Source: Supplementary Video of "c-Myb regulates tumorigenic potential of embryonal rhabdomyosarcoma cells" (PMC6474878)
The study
The authors use a doxycycline (Dox)-inducible shRNA, delivered by lentivirus, to knock down c-Myb in human rhabdomyosarcoma cell lines, and test what this does to cell behaviour in culture and to tumours in mice.

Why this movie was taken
It is the single-cell migration experiment. Cells of the embryonal rhabdomyosarcoma line RD carrying the c-Myb shRNA vector (RD shMYB) share one dish with unmodified parental RD cells, so both have the same conditions. Green is GFP expressed constitutively from the vector: it marks RD shMYB cells and does not report c-Myb level. Grey is phase contrast and shows all cells; parental cells carry no GFP. Dishes were filmed with Dox (48 h pretreatment) or without; neither caption nor frames say which this is. Single widefield view, fixed stage position. Images were taken every 2 min for 48 h; the file has 1440 frames. No printed clock or scale bar.

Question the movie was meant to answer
How do individual RD shMYB and parental RD cells move over time in the same dish, and do they differ?

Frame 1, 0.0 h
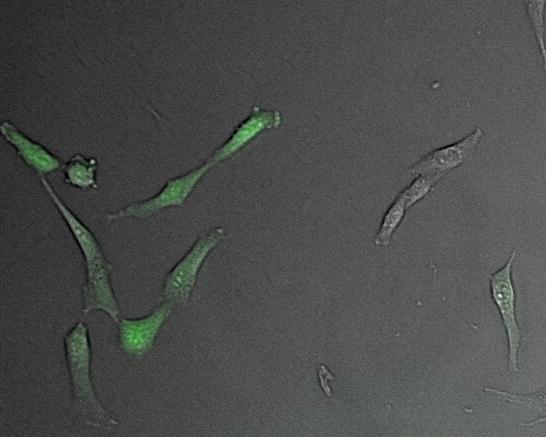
RD cells are embryonal rhabdomyosarcoma cells, myoblast-like tumour cells that failed to complete muscle differentiation and crawl singly. In mesenchymal migration generally, actin polymerisation pushes out a leading edge, integrin adhesions grip the substrate, and myosin II contraction pulls the rear forward. c-Myb, a transcription factor, could affect this only through the genes it controls, so a knockdown should appear as an altered motile habit over hours rather than a sudden stop. The parental cells are an internal control in the same medium, although whether Dox has switched on the shRNA here is unknown.

The cells are sparse, with plenty of free substrate. Most are spread and spindle-shaped, hence adherent and polarised. Several RD shMYB cells, marked by GFP, touch end to end; their uneven brightness probably reflects vector copy number or integration site, not knockdown strength. One has a long, thin process reaching a neighbour and, at its other end, a concave edge strung between two anchored corners, a shape that suggests contractile tension. A rounded, knobbly GFP-positive cell could be dividing, detaching or dying. GFP-negative parental cells form a short chain; a lone, faintly labelled cell nearby is probably shMYB. A single frame cannot yet show speed or direction.

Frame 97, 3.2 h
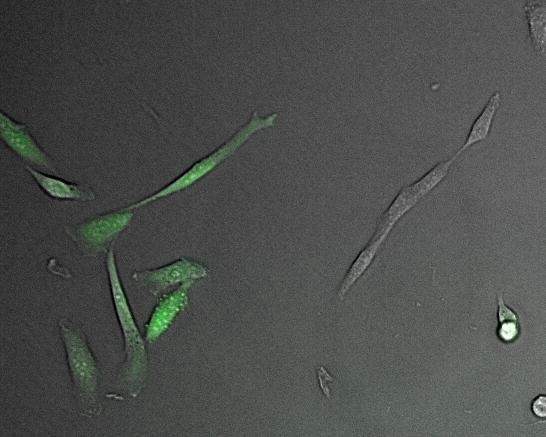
Cell division, as much as crawling, is reshaping the sparse culture. One parental cell, at the end of its chain, rounds up by 0.5 h, splits into two small daughters by about 1.4 h, and both respread in line, so the chain is now four cells stretched along one axis. Mitotic cells generally loosen their adhesions and stiffen their cortex, pausing migration until the daughters re-adhere.

The lone, faintly labelled shMYB cell rounds at about 1.6 h, blebs from 2.4 h, breaks into several lobes at 3.0 h, and is now a bright sphere joined to a small spread body. This could be a disorderly division with one part respreading first, but death or one cell respreading unevenly is not excluded. The knobbly GFP-positive cell from the start elongates within half an hour, rounds again at about 1.3 h without dividing, and spreads by 2.2 h, so it was re-adhering with a setback rather than dying.

The other shMYB cells are motile but mostly stay local. The cell with the long process withdrew it, broadened at that end, then narrowed there again as its opposite end broadened, which suggests repeated polarity reversal. Neither population clearly outruns the other yet.

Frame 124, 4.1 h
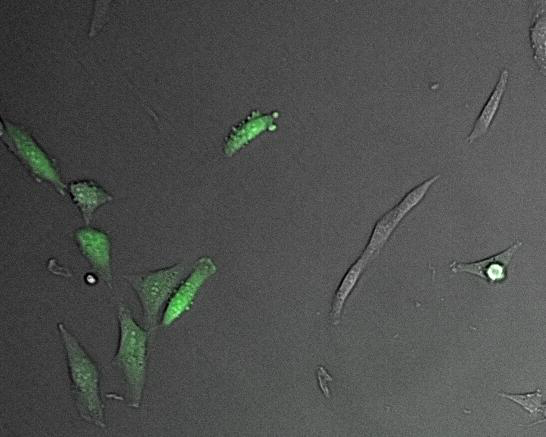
Loss of end-to-end attachments is now driving much of the movement. The long shMYB cell loses its thin tether to a neighbour between 3.5 and 3.7 h, then shortens to less than half its length toward its far end, which stays in place. Its body thus shifts mainly by rear retraction, probably through myosin II tension. By 4.1 h it is covered in blebs, probably from cortical pressure and slack membrane, though early mitotic rounding is possible. Its brighter GFP fits a thicker cell, not new expression. A second shMYB cell withdraws its process more slowly, while two others make a new contact.

The parental chain also breaks, freeing its end cell by about 3.5 h, so separation is not specific to shMYB cells. At the field edge, an apparently GFP-negative round cell splits by 3.8 h and respreads by 4.1 h. By contrast, the faint shMYB sphere remains round as its spread partner carries it about a cell length, weakening the earlier reading of a simple division and making a dying or failed daughter more plausible.

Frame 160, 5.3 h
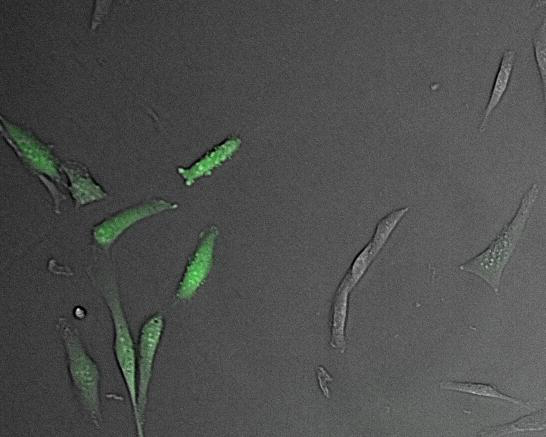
Several RD shMYB cells rebuild their polarity after losing contacts, re-adhering and moving off on new axes. The blebbing cell is not entering mitosis: by 4.5 h it pushes a process from the end opposite its bleb cluster, and after 4.9 h its body follows as the former bleb-bearing end retracts. Renewed actin protrusion and adhesion probably lead, with myosin II pulling the rear. Another shMYB cell draws out a thin tether to its neighbour, sends a second process sideways by 4.7 h, then loses the tether and aligns with that process. A broad shMYB cell narrows and blebs by 4.5 h, showing rapid loss of spread area.

The faint sphere disappears between 4.3 and 4.4 h, and in the same step the spread body beneath it gains about a third in area and shows a granular centre, without a sharp fall in total GFP. The sphere therefore more likely flattened into, or re-fused with, its spread partner than detached, which favours one cell finally respreading, perhaps after failed division, over a dying daughter.

The parental chain shifts lengthwise while staying joined, as its freed cell moves the opposite way. Blebs are more obvious on shMYB cells, but these few cells cannot tie that to c-Myb loss.

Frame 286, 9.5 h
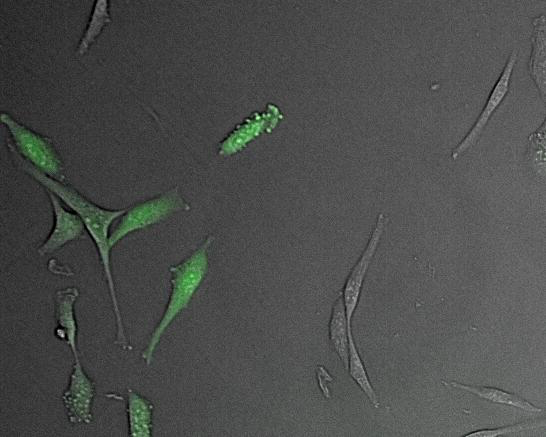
At least two RD shMYB cells now migrate with some persistence, so "mostly local" no longer fits all of them. One, formerly tethered, advances behind a broad, thin lamella from 5.3 to 7.4 h as its rear process shortens. It then becomes three-armed with concave edges, and after about 8 h the rear process grows out again to a long, thin arm by 9.5 h. Its former rear is therefore protruding, and tension probably builds between the arms' adhesions. The faint shMYB cell crosses to the field edge. Others reverse: the blebbing cell advances, backs up and advances again, while another reaches toward neighbours by 6.7 h, then retreats. Blebs come and go, suggesting repeated changes in contractility or membrane attachment rather than death.

Another shMYB cell is still spread at 7.4 h, spherical at 8.1 h, and two blebbing daughters by 8.7 h that respread by 9.1 h, so it can complete mitosis, though its knockdown status is unknown. By 9.5 h a thin strand still links them.

The parental chain compacts as its cells slide alongside one another, while the freed parental cell mainly elongates. Neither population is uniformly faster.

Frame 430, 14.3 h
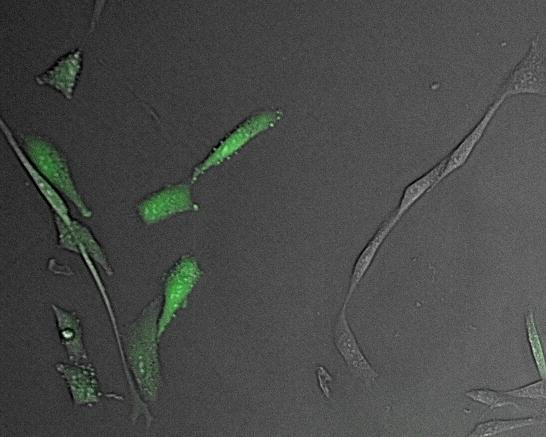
Several RD shMYB cells spend this interval reversing polarity in place, while the parental cells elongate into a longer chain. One bright shMYB cell pulls in its tail by 11.1 h, then swaps its broad and narrow ends several times with little net travel. This suggests repeated loss of a stable front, perhaps as protrusion and contractility compete. Its upper neighbour loses contact with the three-armed cell by 12.7 h, shortens and blebs, elongates to touch the previously blebbing cell by 13.1 h, then shortens again.

The three-armed cell drops its side arm by about 11.1 h and becomes a long spindle. Its lower process goes on advancing and its tip is forked by 14.3 h, so this end is still a protrusion.

The freed parental cell joins a spread, GFP-negative edge cell by 10.0 h and lets go by 12.1 h. The stacked parental cells slide back end to end and meet it from the other side by about 12.3 h, and by 12.9 h the edge cell reaches out and rejoins, completing one long chain. Parental contacts are thus made, broken and remade too. These smooth cells hold their axes better than the blebbing shMYB cells, but chain contacts alone could stabilise polarity, and Dox status remains unknown.

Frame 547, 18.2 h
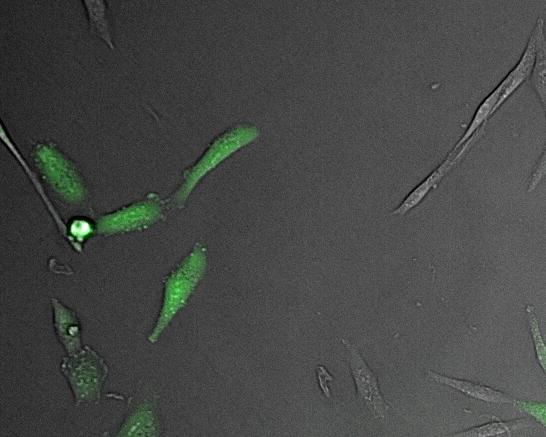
Loss of contact again triggers shortening, now in both populations. The bright RD shMYB cell separates from its faint neighbour by 15.6 h and collapses into a blebbing pear, then re-elongates by 16.3 h and holds its axis. The parental chain sheds its lowest cell between 15.6 and 16.3 h; the remaining cells slide side by side and draw toward the edge cell. Released tension and myosin II contraction probably drive both.

The faintly labelled shMYB cell beneath the long spindle rounds between 15.6 and 16.3 h, probably for mitosis. It is still undivided at 18.2 h, now brighter, smaller and irregular at its base, so late division, mitotic delay or death are all possible.

The spindle's body moves toward the field edge and its long process withdraws after 16.9 h, so the process I called a protrusion ends as a trailing tail.

Three shMYB cells also line up end to end for about two hours, so chaining is not exclusive to parental cells.

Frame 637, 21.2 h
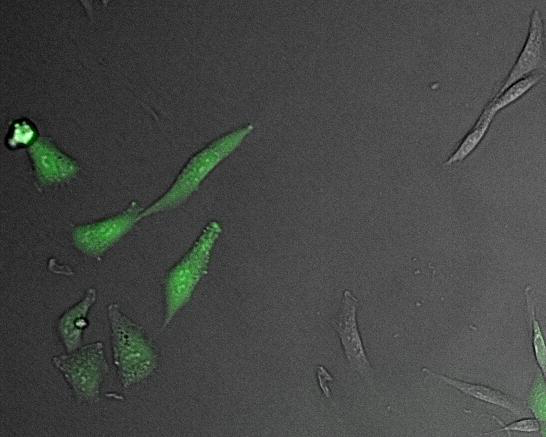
A retracting RD shMYB tail tows the rounded cell away. The long spindle's process shortens steadily toward the field edge, and the sphere travels at its tip, reaching the edge by about 20.2 h, where it touches another shMYB cell. Rear contraction is probably pulling a cell with almost no substrate grip. About five hours after rounding, it has become knobbly rather than producing two respreading daughters, so death, perhaps after failed mitosis, is now likelier than normal division. Its retained GFP argues against gross membrane rupture.

The middle shMYB cell remains strung to its neighbour by a thin strand. Its freed end forks at 19.2 h, swings up as a curved process by 20.2 h and retracts by 21.2 h, apparently another protrusion that fails to hold. The faint neighbour of the bright shMYB cell, which had backed to the field edge, reverses and crawls in again behind a thin lamella from 18.5 h, becomes compact and blebbed at 19.2 h, then respreads.

The parental chain's free end draws steadily toward the edge cell as its members slide together, and a lone parental cell also advances steadily, so here persistence does not require chain contact.

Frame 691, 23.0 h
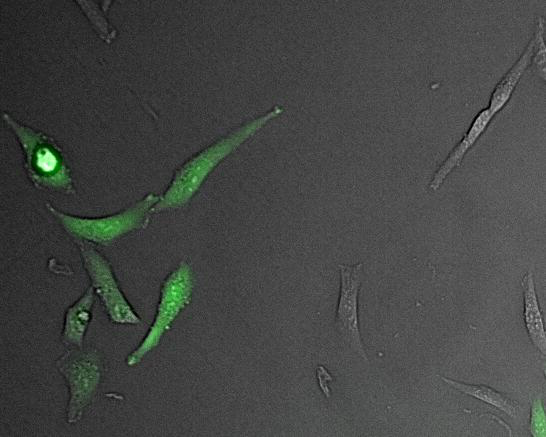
Several RD shMYB cells turn new protrusions into displacement by letting go at the rear. The bright blebbing cell extends its lower process to a faint shMYB neighbour by 21.8 h, while its opposite end thins. Between 22.1 and 22.4 h that end snaps in and blebs, probably as adhesions yield to myosin II tension, and the body shifts forward. The faint neighbour meanwhile advances upward by elongating and withdrawing its broad rear.

The middle cell's new side arm briefly reaches this faint cell, then withdraws, leaving a concave-edged crescent. Its partner retracts its free tip, then regrows it farther by 22.7 h, so a failed protrusion can be replaced within about an hour.

The rounded cell, undivided after about seven hours, now sits over its neighbour, which has extended beneath and past it; rearward surface flow may carry it.

The parental chain's free end reverses and advances away from the edge cell, so parental chains change direction too.

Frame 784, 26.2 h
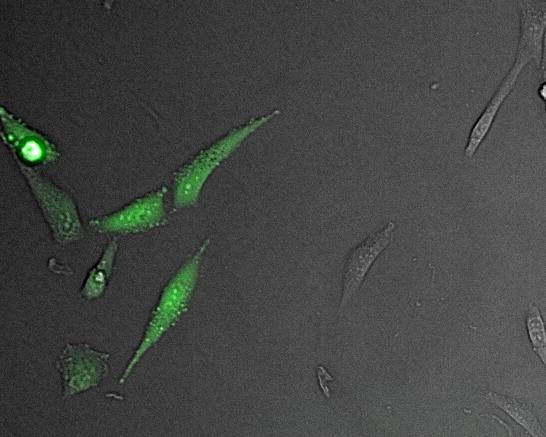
The RD shMYB cells mostly probe and withdraw, and few turn this into net travel. The middle crescent pulls in its free tip by 23.6 h and blebs. Its partner then loses its whole long process between 23.9 and 24.6 h, blebbing heavily, and regrows it to nearly the same point by 25.4 h, perhaps along adhesive residue or retraction fibres. The bright spindle likewise loses its upper process by 24.7 h and rebuilds it by 25.4 h. Blebs thus accompany rapid retraction again, as expected if a contractile pulse raises cortical pressure. The middle cell and its partner have largely separated by 25.1 h.

The faint shMYB cell is the exception, advancing about its own length toward the cell beneath the sphere. That sphere, still undivided ten hours after rounding, carries smaller bright lobes from 23.6 to 25.1 h, strengthening the case for death with fragmentation.

The lone parental cell drops its tail by 23.8 h, then extends a new front and moves on. In the parental chain, the upper cell joins the edge cell, stretching its link to the lower cell, which follows as its free end retracts.

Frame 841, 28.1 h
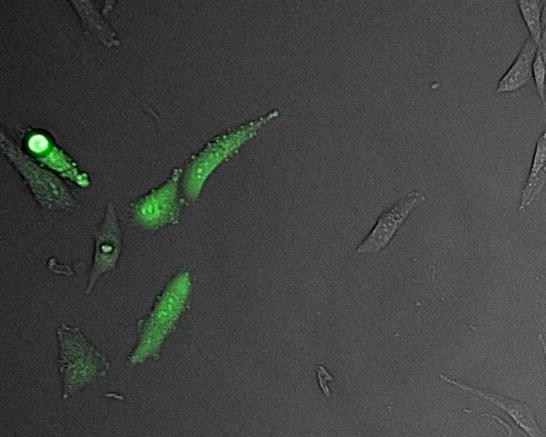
Several RD shMYB cells lose protrusions faster than they turn them into travel. The middle cell holds a pointed process until 26.5 h, when a small, faint shMYB cell reaches its tip; by 26.8 h it has pulled in and blebbed. It reaches out again and shortens by 28.1 h as the two meet once more. This could be contact-triggered repulsion, but two encounters cannot exclude spontaneous retraction. The bright spindle withdraws both ends between 27.7 and 28.1 h, probably a contractile pulse overcoming weak adhesions. By contrast, the middle cell's partner keeps its regrown process throughout, so not all fail.

The cell beneath the sphere advances out of the edge and narrows as it slides past its faint neighbour. The sphere, undivided after about twelve hours, ends at its rear, as rearward surface flow would predict.

The lone parental cell retracts its tail and advances steadily. The parental chain's lower cell draws up toward the edge group, where a bright round cell gives way to spread GFP-negative cells, possibly after division.

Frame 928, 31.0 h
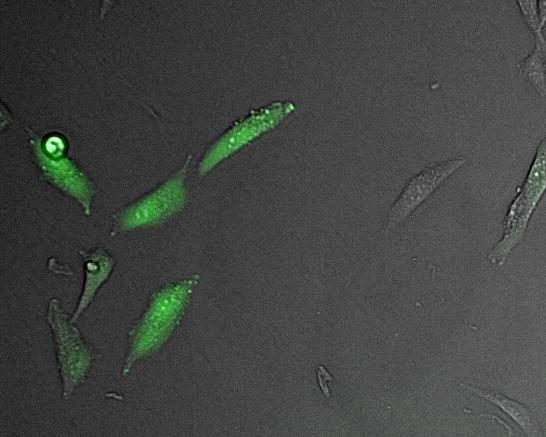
Several RD shMYB cells again extend and retract for little net travel. The bright spindle shoots out an upper process between 28.5 and 29.0 h, holds it until 30.5 h, then loses it by 31.0 h, probably because its adhesions never mature enough to resist myosin II tension. The middle cell's partner instead keeps its front and creeps along it.

The middle cell reaches the small, faint cell at 29.0 h. The small cell's upper process is gone by 29.5 h and the middle cell shortens by 30.0 h, strengthening the case for contact repulsion. Yet the small cell's other tip stays against a third shMYB cell, so contact alone is not enough.

The undivided sphere bursts into large lobes by 29.0 h, which merge or retract by 30.5 h, suggesting reversible, contractility-driven blebbing in a probably dying cell.

The lone parental cell advances steadily. A cell entering from the edge group shows weak GFP, so that group may not be wholly parental, as I had assumed.

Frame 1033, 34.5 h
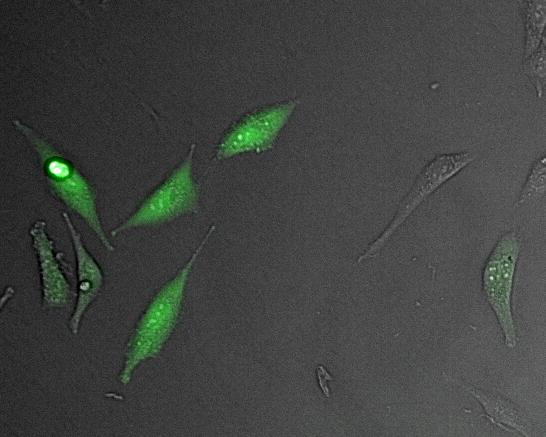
Protrusion and retraction now repeat in the bright RD shMYB spindle as a rough cycle. It regrows its upper process by 31.5 h, loses it between 33.3 and 33.6 h and rebuilds it along the same line by 34.1 h. Earlier losses came near 24.6, 28.0 and 30.7 h, so tension may build and break young adhesions about every three hours.

The middle shMYB cell re-extends toward the cell beneath the sphere. Their tips lie almost touching from 33.3 h without recoil, weakening obligatory contact repulsion. Its partner keeps its front but repeatedly withdraws and re-extends its rear, and the third shMYB cell drops its tail by 31.5 h and climbs about a body length.

The weakly GFP-positive edge cell leaves its GFP-negative neighbour and advances, so an shMYB cell can also travel persistently. The lone parental cell, by contrast, stops advancing: its upper end stays put while the opposite process lengthens, perhaps starting a reversal. The undivided sphere is now compact, about 18 hours after rounding, favouring death.

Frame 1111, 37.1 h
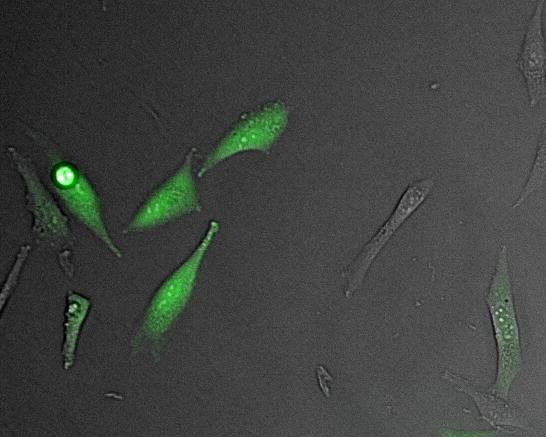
Two shMYB neighbours, the middle cell and its partner, repeatedly meet and recoil. The partner reaches the middle cell's upper tip at about 34.8, 35.6 and 36.6 h, but is short and blebbed at 35.3 and 36.2 h; the middle cell pulls back fully only the first time. Contact may trigger contractility, though their tips are still close without recoil at 37.1 h.

The bright shMYB spindle loses its upper process by 34.9 h, within an hour of rebuilding it, so my three-hour cycle was too regular. It regrows to the same point by 35.9 h and holds while the lower end blebs and retracts at 36.6 h, drawing the body upward. Stronger adhesion at that tip probably decides which end yields.

The third shMYB cell climbs about a body length, while its small neighbour withdraws its upper process and shifts the opposite way. The weakly labelled edge cell advances to meet a GFP-negative cell.

The lone parental cell does reverse: its new process advances and the old front retracts. A second GFP-negative cell, presumably parental, pushes a smooth, slender process into the shMYB group from the nearby field edge, so the two populations now share the same crowding there.

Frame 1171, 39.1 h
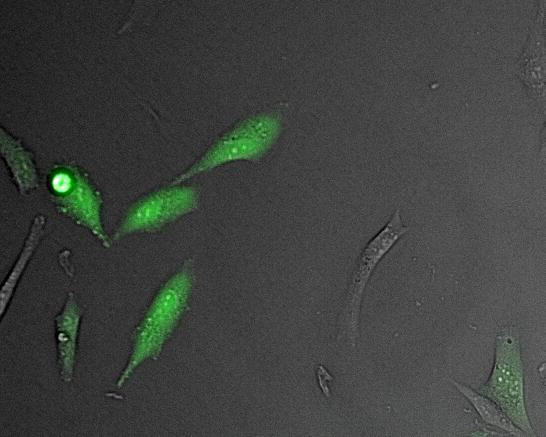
The bright RD shMYB spindle now gives up the end I thought was its better-anchored one. After 37.4 h its upper process shortens gradually until the end is blunt at 38.7 h, while the lower end becomes a long process and the body shifts that way. So grip is not a fixed property of one tip; adhesions there probably age or disassemble. This slow withdrawal, without heavy blebbing, differs from its earlier snap-backs.

The middle cell and its partner stay linked or nearly so from 37.7 h, and by 39.1 h the partner's process lies against the middle cell without recoil, weakening contact repulsion further. The cell beneath the sphere abruptly loses its lower process by 37.7 h, regrows it to the middle cell's tip by 38.7 h, then retracts its opposite end and blebs. That looks like rear release rather than recoil at the contact.

The lone parental cell keeps advancing in its reversed direction, drawing its rear along. The weakly labelled shMYB cell drops its upper process within 0.3 h and moves toward the field edge, so rapid rear release and travel are possible in shMYB cells too.

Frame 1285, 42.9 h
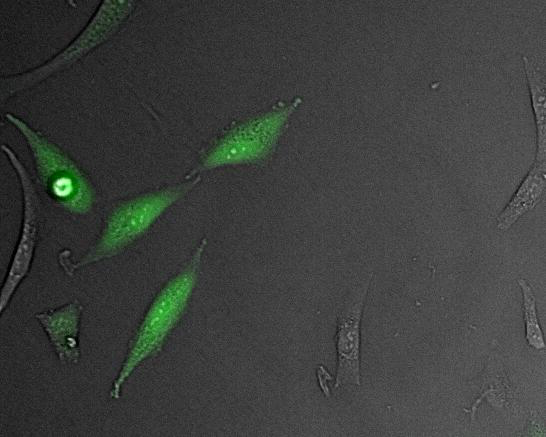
The bright RD shMYB spindle alternates its ends without going anywhere. It drops its lower process by 39.5 h as the upper one shoots out, rebuilds the lower by 41.6 h while the upper shortens to a blebbed stub at 42.3 h, then regrows the upper. Probably two competing fronts share actin and contractile resources, so neither dominates. The cell beneath the sphere loses its lower process, pushes a new one to the field edge by 40.4 h, retracts it at 42.3 h and regrows it. The sphere hardly moves, so its host slides beneath it; it remains undivided about 27 hours after rounding.

The partner's process withdraws from the middle cell by 39.7 h; the middle cell then reaches back, and their tips meet again by about 40.9 h and stay close without recoil.

The lone parental cell keeps advancing until about 41 h, its thin rear following without blebbing, then stalls, its body moving only slightly over the next two hours. The GFP-negative cell from the other edge extends smoothly to the sphere's host, forks against it near 39.7 to 40.9 h, then slides past. Contact therefore redirects it without a snap-back. The weakly labelled shMYB cell leaves the field by about 42 h and another enters opposite trailing a long process, so local behaviour is not universal among labelled cells.

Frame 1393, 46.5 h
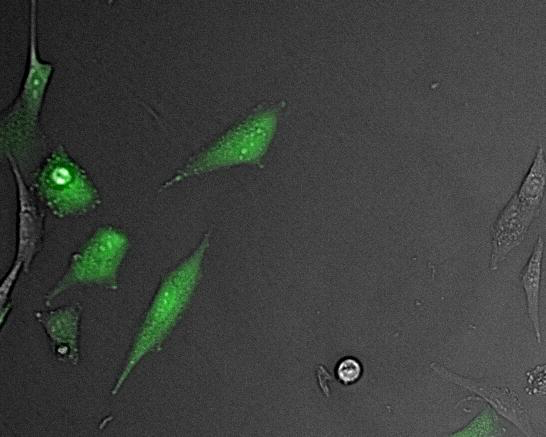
The lone parental cell, already stalled, gives up its long directional run and rounds up, probably to divide. It keeps a thin upper process until 43.9 h, withdraws it by 44.1 h, compacts by 44.7 h and is a sphere by 45.0 h. Some frames from 45.3 h show a bar across the sphere, as a metaphase plate would, but it stays undivided at 46.5 h, so mitosis is likely but unproven, and detachment before death is possible.

Among RD shMYB cells, the newcomer now migrates most persistently: it pushes a broad, thin lamella toward the cell beneath the sphere while stretching a long tail behind. That host loses its upper process by 43.8 h, then becomes compact and covered in blebs by 46.5 h, probably from cortical contraction; its rider is undivided after about 30 hours.

The bright spindle shortens both ends and blebs at 43.1 h, re-extends both by 43.9 h, loses its lower process at 44.7 h and regrows it within about 0.6 h, ending in place. The partner's process touches the middle cell at 44.4 h and holds, whereas the middle cell withdraws, re-approaches, then blunts that end and extends the opposite one, reviving contact repulsion as a possibility.

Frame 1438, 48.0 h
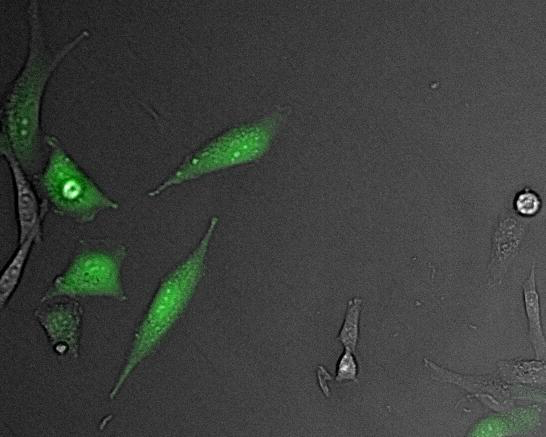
The lone parental cell was in mitosis, not dying. Its sphere elongates from 47.0 h, constricts at 47.2 h and is two daughters by 47.4 h, over two hours after rounding. By 48.0 h one daughter has respread and the other is only partly flattened, still joined by a narrow waist. A second GFP-negative cell, at the far edge, rounds by 47.0 h and remains undivided.

The RD shMYB cells keep reshaping locally. The sphere's host loses most of its blebs and pushes out a new corner process, so its contracted state was reversible; its rider is still undivided. The broad cell beneath extends a process by 47.0 h that nearly meets its neighbour's tip at 47.2 h, then loses it by 47.5 h. Contact repulsion is possible, but the neighbour mainly retracts its opposite end. The newcomer's body moves forward, yet it grows a second arm at its rear, probably a competing front.

Over 48 h, long directed runs occurred in both populations: the weakly labelled shMYB cell moved as fast as the lone parental cell. What sets several bright shMYB cells apart is staying in place, and with few cells and unknown Dox status this cannot be attributed to c-Myb loss.

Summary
RD cells are myoblast-like tumour cells that crawl singly by extending a front, adhering and retracting the rear. GFP marks shMYB cells, not c-Myb level. Contacts broke in both populations by about 3.8 h, often followed by shortening. From about 9.5 h, many shMYB cells extended, blebbed, retracted and swapped ends. From 22 h to the end the bright spindle's centre stayed within about a fifth of its own length of one spot, probably because competing fronts and contractile pulses cancelled its progress.

Parental cells were smoother. They chained, slid past one another and separated, and a lone parental cell ran steadily, reversed around 34.5–37.1 h, ran back until about 41 h and then stalled. Some shMYB cells also travelled, including a weakly labelled cell (31–42 h) and a later newcomer. Both populations divided: parental cells near 1.4 and 47.4 h, an shMYB cell by 8.7 h. Another shMYB cell rounded near 16 h and never visibly divided.

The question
Partly. Both populations are motile, and their habits differ in part: many shMYB cells reshape and reverse locally, whereas some parental cells make longer smooth runs. The lone parental cell covered nearly two of its own lengths outward between 21 and 31 h and a similar distance back between 33 and 41 h, while the bright spindle went nowhere. Its reversal makes net displacement a poor measure of its motility. The weakly labelled shMYB cell kept pace with it: about 1.6 lone-parental-cell lengths in 7 h, so running speed does not separate the populations. A second GFP-negative cell also advanced smoothly among the shMYB cells from about 34 h, so crowding alone does not dictate the local habit. Only a few cells were tracked, and the time interval is uncertain. With Dox status unknown, the movie cannot show whether c-Myb loss causes any difference.

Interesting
First, the shMYB cell that rounded near 16 h stayed undivided for about 32 h, was towed by a retracting tail and then rode a neighbour for about 25 h. It lobed reversibly near 29 h and is ring-like and only slightly smaller at 48.0 h. Death after failed mitosis is moderately likely; engulfment by its host is speculative. Chromatin, caspase and membrane reporters with confocal imaging would separate these.

Second, retracted processes often regrew to nearly the same point, within about 0.5 to 1 h (24.6–25.4, 33.6–34.1 and 34.9–35.9 h). In dividing cells, retraction fibres keep a memory of the earlier cell shape (PMC7614879); such fibres or adhesive residue may guide regrowth here. The return is clear, the cause uncertain. Membrane and integrin labelling, or enzymatic removal of residue, would test it.

Third, blebs repeatedly accompanied rapid shortening and then resolved, more conspicuously in shMYB cells. Blebs are generally driven by pressure from the contractile cortex and favoured by weak membrane–cortex attachment (PMC3989058), so either could explain this. I am confident of the association, but not of a c-Myb link. Blinded scoring with and without Dox, a non-targeting shRNA, c-Myb rescue and ROCK inhibition would test both.

